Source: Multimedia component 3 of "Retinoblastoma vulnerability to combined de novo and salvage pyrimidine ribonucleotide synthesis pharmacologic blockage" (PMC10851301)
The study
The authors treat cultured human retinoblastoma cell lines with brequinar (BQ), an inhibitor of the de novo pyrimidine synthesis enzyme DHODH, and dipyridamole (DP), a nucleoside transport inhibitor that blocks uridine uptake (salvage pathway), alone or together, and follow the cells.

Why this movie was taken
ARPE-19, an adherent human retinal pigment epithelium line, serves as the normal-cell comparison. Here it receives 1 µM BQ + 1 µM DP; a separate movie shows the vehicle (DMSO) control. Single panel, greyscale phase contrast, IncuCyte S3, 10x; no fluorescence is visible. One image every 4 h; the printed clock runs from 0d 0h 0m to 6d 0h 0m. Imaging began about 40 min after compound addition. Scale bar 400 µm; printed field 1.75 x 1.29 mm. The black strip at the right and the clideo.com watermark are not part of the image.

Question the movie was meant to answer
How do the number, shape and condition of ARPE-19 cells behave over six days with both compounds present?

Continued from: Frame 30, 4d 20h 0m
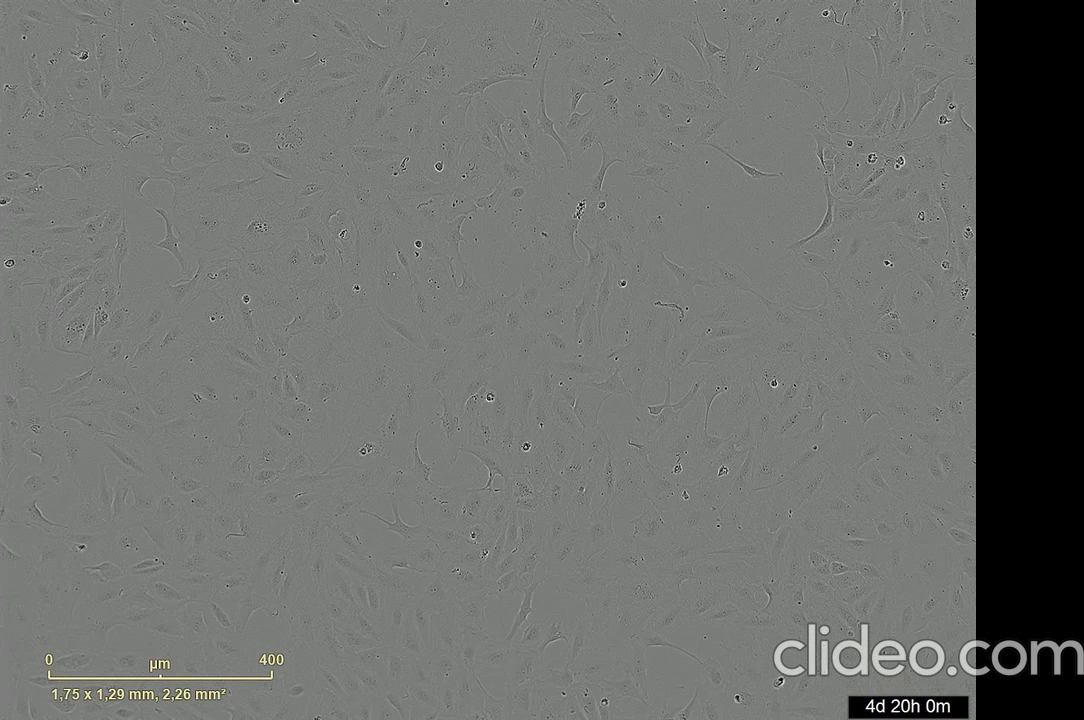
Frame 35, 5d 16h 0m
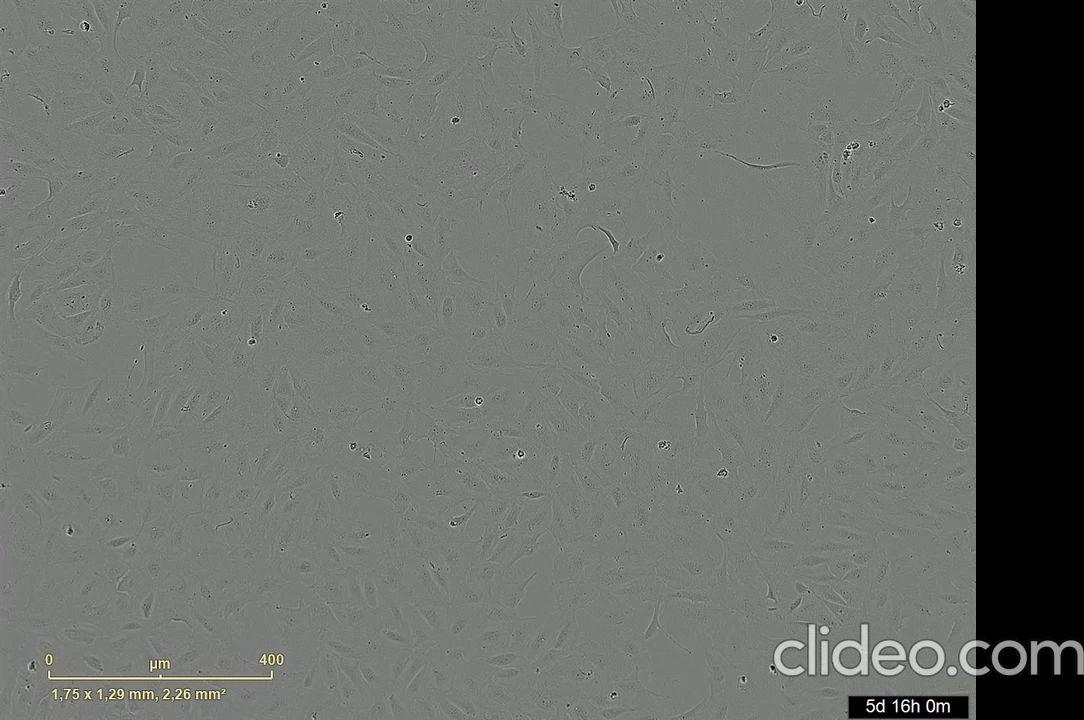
The ARPE-19 sheet still maintains itself at 136 h, with survivors moving and reshaping while a few cells fail, and the large upper-right gap remains open although the smaller gaps have closed. At the left, the cell full of dark granules, suspected of ingesting the remains, elongates beside its broad granular neighbour at 120 and 124 h. A similarly granular cell later curves around that neighbour, its granules apparently moving with its shape. If it is the same cell, this favours material held inside a living cell over a corpse lying on top, though lipid or lysosomal storage would look alike.

Below them, a very long, thin cell at 132 h leaves only a small dark bead and faint thread at 136 h, probably failed retraction. Right of centre, the old beaded strand is not cleared: it bends, then folds into a loop beside a cell, keeping its length of about 70 µm while it shifts by some tens of micrometres, perhaps dragged by motile neighbours. The spindle bordering the gap lengthens to about 150–170 µm without colonising it, and I find no convincing daughter pair.

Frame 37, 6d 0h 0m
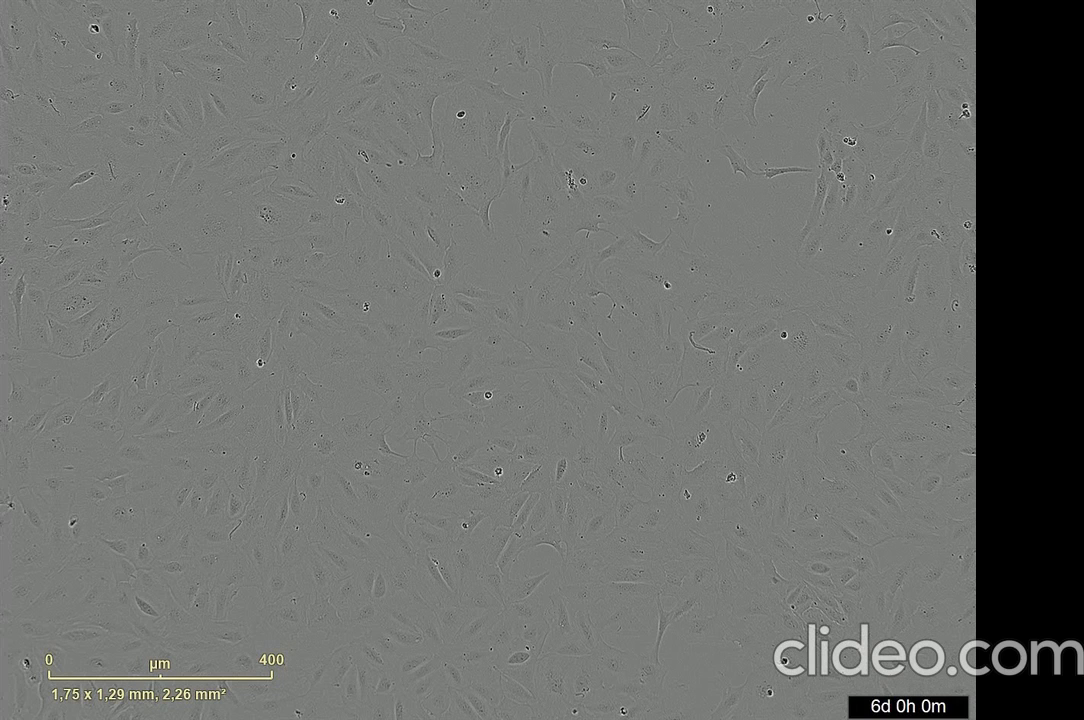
ARPE-19 cells end six days of combined treatment as a living, motile sheet that is mostly attached, with scattered deaths but no collapse. In the large upper-right gap, the long spindle shortens and moves toward the right border, and an armed cell comes to meet its free end. Together they now bridge part of the space, so adhesion and contractility still work, but most of the gap stays open. The broad granular cells at the left also survive, further support for stable stored or ingested material. The beaded strand right of centre unfolds into a hook, still uncleared, and the persistent refractile spheres are too long-lived for mitosis.

The population ends about 75% larger than it began, but nearly all of that gain came in the first 52 h; for the last four days it has been level. The vehicle field, begun at the same density, reached nearly three times its starting number and closed its sheet. The treated cells therefore stopped expanding with free substrate still beside them, which fits cytostasis with maintenance of survivors rather than contact inhibition, probably on residual synthesis, incomplete transport block or recycling of UMP and CMP from their own RNA, a known salvage route (PMC8405683).

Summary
ARPE-19 cells need pyrimidines for RNA upkeep and, in larger amounts, for DNA replication. Brequinar blocks their synthesis and dipyridamole limits uridine import. At 0 h the cells are spread, spindle-shaped to polygonal, in loose groups with bare substrate between them. They then multiply slowly, by about a quarter at 28 h and 70% at 48 h, and stop at about 52 h; number stays level for the remaining four days. The vehicle field, begun at the same density, grows 2.6-fold by 48 h and closes into a sheet of nearly three times its starting number. One division is well supported, an isolated cell replaced by two between 24 and 28 h; other pairs at 32–60 h are candidates. From 16 h some cells break into beaded fragments, more often from 32–40 h, without a collapse. Thin-armed cells become common from 40 to about 80 h, then decline. Later, survivors spread into the smaller gaps while the large upper-right gap stays open.

The pattern is slowed growth followed by cytostasis with free space remaining. Residual synthesis, incomplete transport block or RNA recycling probably sustains the survivors.

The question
The movie, read beside its vehicle control, answers most of it. Number rises from roughly 280 to 490 cells in the measured field, nearly all of it before 52 h; the vehicle goes from roughly 290 to 830. Because bare substrate remains, crowding does not explain the stop. The counts cannot separate complete arrest from rare births matching rare deaths. Condition: most cells stay attached and motile for six days, with scattered deaths throughout (36, 92 and 100 h are good examples); from 32 h bright or fragmented bodies run at about twice the vehicle number. Shape: spread cells at 0 h, many thin-armed cells at 40–80 h, a spindle-shaped to flat sheet at 144 h. The movie shows survival with restrained growth. In other work, brequinar alone neither slowed ARPE proliferation nor activated apoptosis (PMC7707548), so blocking salvage as well may matter here. Only one field per condition is available; the share of each drug requires single-drug movies, and selectivity requires the retinoblastoma movies.

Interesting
1. Growth lags the vehicle by 16 h yet continues until about 52 h, then stops although space remains. Pool dilution through successive cell cycles could produce this delay; a slowly building checkpoint response could too. I am fairly sure of the plateau, unsure of its mechanism. Test: EdU pulses, p53 and p21, nucleotide measurements by the day, and uridine or drug washout after 52 h.

2. The population passes through a thin-armed phase at 40–80 h, with more than twice as many such cells as the vehicle, then largely loses it. The vehicle is denser by then, so cell contact may contribute; dipyridamole-raised cAMP, adhesion loss or declining drug activity are alternatives. Test: single drugs, cAMP measurement and drug replenishment, scoring shape at matched density. The dark nuclear dots seen from 8 h are not such a drug sign: vehicle nuclei show them too.

3. Broad, coarsely granular cells persist for days, and one near a corpse becomes packed with granules around 116 h. They may store lysosomal material or lipid, or engulf dead neighbours, perhaps recycling their nucleosides. Not all debris is cleared: one beaded strand about 70 µm long persists right of centre, apparently from 8 h to the end. Persistence is fairly certain, uptake tentative, recycling speculative. Test: LAMP1 and lipid stains, pH-sensitive labelled corpses, and isotope tracing from labelled dead cells.

